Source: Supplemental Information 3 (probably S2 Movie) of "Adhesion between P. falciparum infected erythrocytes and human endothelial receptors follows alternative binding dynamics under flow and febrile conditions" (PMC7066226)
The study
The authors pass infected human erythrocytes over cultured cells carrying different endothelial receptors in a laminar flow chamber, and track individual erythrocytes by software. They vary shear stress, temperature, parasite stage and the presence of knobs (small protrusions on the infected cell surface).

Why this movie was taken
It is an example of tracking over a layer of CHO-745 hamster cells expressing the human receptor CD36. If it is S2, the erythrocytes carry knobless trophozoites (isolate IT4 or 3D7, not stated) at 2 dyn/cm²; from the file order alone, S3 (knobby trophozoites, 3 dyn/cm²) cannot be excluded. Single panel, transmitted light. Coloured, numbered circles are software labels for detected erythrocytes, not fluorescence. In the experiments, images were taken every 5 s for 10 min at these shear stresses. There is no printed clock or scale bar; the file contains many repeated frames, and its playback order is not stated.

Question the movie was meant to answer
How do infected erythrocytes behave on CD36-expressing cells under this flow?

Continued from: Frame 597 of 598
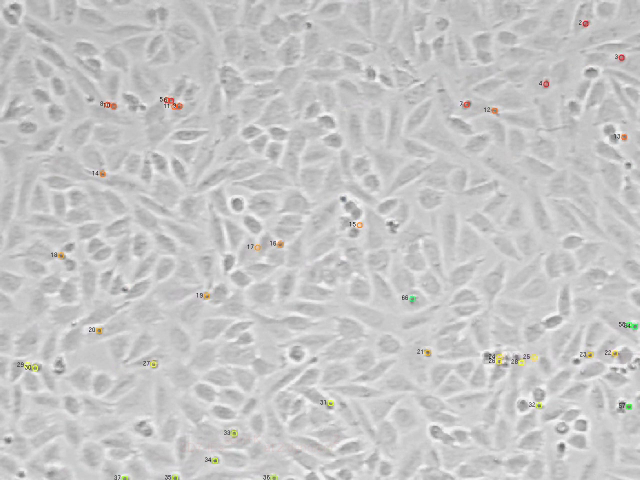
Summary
Schizont-infected erythrocytes creep over CD36-expressing CHO cells in bursts, under opposition between flow drag and, probably, PfEMP1–CD36 bonds that break and re-form. Cell 47 crosses most of the field by frame 501, whereas 10 barely moves throughout. Cell 14 holds, lurches before frame 211, then nearly stops; 74 stops beside it by 325, breaks away by 361 and runs on. Cell 16 edges forward only about two erythrocyte widths by 547. Probable captures (83, 20, 61, 79, 140, 43, 18) appear on surface that was bare one image earlier; fewer cells (63, 41, probably 61) vanish from it. Many are still bound at 597.

About 200 images are each held for three frames. At 5 s per image that is roughly 17 min, and 10 min would need about 3 s, so absolute speeds stay uncertain.

Labels at frame 597 are low and ordered across the field, so the software tracked from the last frame backward. The companion tracked recordings are numbered the same way. Playback itself is probably forward: bound groups grow through this movie, as expected during perfusion, and in an unlabelled companion, filaments on fixed cells trail the same way these cells creep. Neither is proof; if playback is reversed, captures and releases swap, but intermittent motion does not change.

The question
Largely answered for behaviour. On CD36 at 2 dyn/cm², infected erythrocytes move intermittently in one direction, with long holds and very different individual speeds. Frames 1, 211, 391 and 501 show this best through 47, 34, 14 and 10; 265–391 show arrest and renewed motion in 74. The caption identifies 3D7 schizonts, with "+K" most likely meaning knobby; another file of the set carries the "troph-K" caption at 2 dyn/cm². Rotation is unresolved, so rolling cannot be separated from sliding here, although a review of this system reports continuous rolling of schizonts on CD36 and stationary binding to ICAM-1 (PMC9785914). Label swaps prevent exact capture and detachment rates, and CD36 dependence needs a receptor-free control.

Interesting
1. Cells 34 and 47 start side by side, yet by frame 501 47 has travelled about six times as far. Bond number may differ through PfEMP1 variant, parasite age or local CD36. The difference is clear; its cause is not. Image surface PfEMP1 and CD36 on tracked cells, or repeat on uniform purified CD36.

2. Bound erythrocytes may influence one another: 112 joins 68 by 457, but an encounter at 117 by 501 ends with one cell leaving and one staying. The downstream cluster both holds bodies and sheds them, around 211–265 and 325–361 for example. Blocking, local flow or mutual stickiness could contribute. My confidence is low because identities change. Vary cell density and record faster at higher magnification, with CD36 blocked as a control.

3. Several separated cells step together, around 528 and 564 for example, while others hold. Over the whole movie, however, step sizes of the fast cells correlate only weakly (mean r about 0.08, at the upper edge of chance), so any shared flow pulse is small beside each cell's own bond failures. Check original timestamps and record flow using tracer beads.

